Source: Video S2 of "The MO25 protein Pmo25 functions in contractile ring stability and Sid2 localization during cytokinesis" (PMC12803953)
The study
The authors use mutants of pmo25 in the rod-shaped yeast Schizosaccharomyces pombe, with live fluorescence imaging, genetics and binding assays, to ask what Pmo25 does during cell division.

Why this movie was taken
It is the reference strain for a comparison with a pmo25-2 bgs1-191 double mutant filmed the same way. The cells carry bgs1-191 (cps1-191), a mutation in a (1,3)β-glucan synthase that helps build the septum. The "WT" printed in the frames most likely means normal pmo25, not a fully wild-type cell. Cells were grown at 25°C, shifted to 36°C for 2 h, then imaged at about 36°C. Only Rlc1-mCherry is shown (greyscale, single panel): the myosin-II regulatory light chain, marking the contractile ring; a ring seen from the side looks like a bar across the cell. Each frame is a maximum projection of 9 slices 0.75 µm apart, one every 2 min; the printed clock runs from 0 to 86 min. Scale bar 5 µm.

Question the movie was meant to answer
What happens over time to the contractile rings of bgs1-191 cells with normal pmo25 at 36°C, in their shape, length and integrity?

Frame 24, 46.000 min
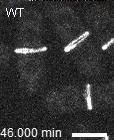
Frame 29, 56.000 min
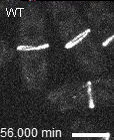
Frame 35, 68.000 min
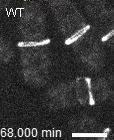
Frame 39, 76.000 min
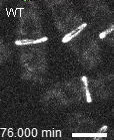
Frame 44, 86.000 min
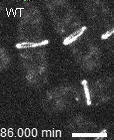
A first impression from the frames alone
A stalled ring puts out a faint second hoop: a cortical strand extends about 1.5 µm, then outlines a loop parallel to the main ring before fading. Seen: a short spur at the ring's weaker end at 58 min extends along the cell side by 62 min, bends into the cell at 66 min, and at 68 min forms a patchy line roughly parallel to the ring, with a patch near the opposite side. It fades by 70-72 min while the main bar stays bridged and full width. Inference: the geometry looks less like random fraying than a weak sub-bundle splitting off, staying tethered at one end and sliding toward the pole while still spanning much of the cell circumference. A new accessory ring or node strand assembling on the cortex and failing to merge would look similar. Known: whole-ring sliding and attached Rlc1 strands have been reported in cps1-191 cells, so the unusual part is a partial, reversible split with the parent ring left in place. This is one event in one cell.

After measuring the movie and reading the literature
A stalled division ring briefly sheds a strand
In one of three stalled yeast division rings measured, a faint side strand grew from the ring's end along the cell edge and vanished within about 15 minutes while the ring stayed whole; one ring in a related double mutant did much the same before breaking.

The tests that would settle where this strand comes from (3D, membrane and actin markers, photoconversion, many cells) cannot be run on this movie, and one check went against the first reader: the middle of the 'second hoop' is not above noise.

A contractile ring in fission yeast is a bundle of actin and myosin held against the membrane. When the glucan synthase Bgs1 is impaired, the ring forms but hardly constricts, and this movie is offered as an example of rings that simply sit there. In 1 of 3 rings measured, a strand leaves the ring. Beside the upper end of the lower ring, signal along the cell edge rises from 58 min, is clearly one-sided at 62-68 min, and peaks at z 10.8 at 66 min. From 64 min its tip bends into the cell about 1.65 µm out, and a patch follows near the opposite edge at 68-72 min. By 74 min the arm is gone, and the parent ring keeps its length of about 4 µm. So an arm, a bent tip and a far patch are seen; a closed loop is not. The excess over the whole region is only about 3 SD, partly rising background. The start is less tidy than first described: at 56 min a spur lies on the other side of the same ring end.

The left ring has only short spurs and the middle ring none, by a detector that proved insensitive. In the double mutant of Video S3, one ring sends out a strand up to about 2 µm long at 20-28 min with a patch at the opposite edge, looks regular by 34 min, and breaks from about 38 min. One ring of each genotype cannot show a difference.

The likeliest account is fraying of a poorly anchored part of the ring. That is inference: spots lie nearby beforehand, so new myosin assembling on the cortex remains open, and the later rise in ring signal fits several explanations.

The source paper, in Figure 1 and the passages read, does not describe the strand. It scores 0 of 64 bgs1-191 rings as disrupted and shows 0-40 min; this ring never breaks, so that score stands. The nearest paper, PMC4489101, already reports Rlc1 strands connected to disorganised cps1-191 rings, and PMC5066963 reports unravelled and double rings when Sbg1 is defective. What is left is the time course, in one cell, of a strand appearing and resolving beside an intact ring. Interest is modest.

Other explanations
1. New strand or nodes assembling on the cortex and touching the ring (about 22%). For: spots in the same compartment at 52-60 min before the strand, ring signal rising afterwards. Against: the strand appears attached at the ring end while it lengthens. Untested; needs photoconversion.
2. An edge spur plus unrelated specks read as one hoop (about 10% for the whole structure; clearly higher for the lower half alone). For: the middle third is empty by measurement and specks occur at other times. Against: arm and upper bend are continuous in frames 33-34; S3 also shows signal at both edges of one face.
3. Noise, compression or stage shift (under 2%). Against: four consecutive one-sided frames, shape, drift check.
4. Onset of ring collapse (about 1-3%). Against: full width to 86 min. For: the S3 ring broke about 10 min after its strand resolved, 1 of 1.

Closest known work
Nearest: PMC4489101 (opened). Same: cps1-191 with Rlc1-RFP; disorganised, fragmented rings 'with Rlc1 strands connected to the ring'; sliding, unconstricted rings; pxl1 deletion rings occasionally split in two. Differs: the strands were described in cells with membrane invagination and septum formation (6 h at 37°C, sorbitol), with no time course of a strand in the passages read. Left as new: only the timing, in one cell, of a small strand appearing and resolving beside an unconstricted ring that stays whole.
PMC5066963 (opened): cps1-191 rings fail to constrict and slide; sbg1 deletion rings unravel; sbg1-3 rings split and intertwine. Differs: splitting is in another gene and is lasting.
PMC11433389 (opened): Myo51 peels leave constricting rings. Differs: they move inward, and it is another myosin.
PMC3419747 (opened): cps1-191 rings collapse under salt stress and are later repaired. Differs: whole-ring and stress-induced.
PMC12132425 (opened): preprint of the source.
PMC11449445 (not opened; abstract only): whole-ring sliding with low PI(4,5)P2.

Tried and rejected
1. Closed hoop: not supported, middle third at noise.
2. Strand strictly on one side: rejected for the onset; the right-hand spur at 56 min and raised mirror signal in frames 28-31.
3. Ring tilt as a sign of the strand pulling: slope rises from about 0.04 to 0.22, but the estimated cell axis also changes, noisily, so whole-cell rotation may explain it. The 'low tilt 89' column in a check is my indexing error and is unused.
4. First segmentation lost the ring; replaced.
5. The general spur detector failed its positive control in S3, so its negative for the middle ring is weak; a corrected box found the S3 strand but was not rerun on the middle ring.
6. Reabsorption as shown: rejected; the ring-intensity rise has other explanations.

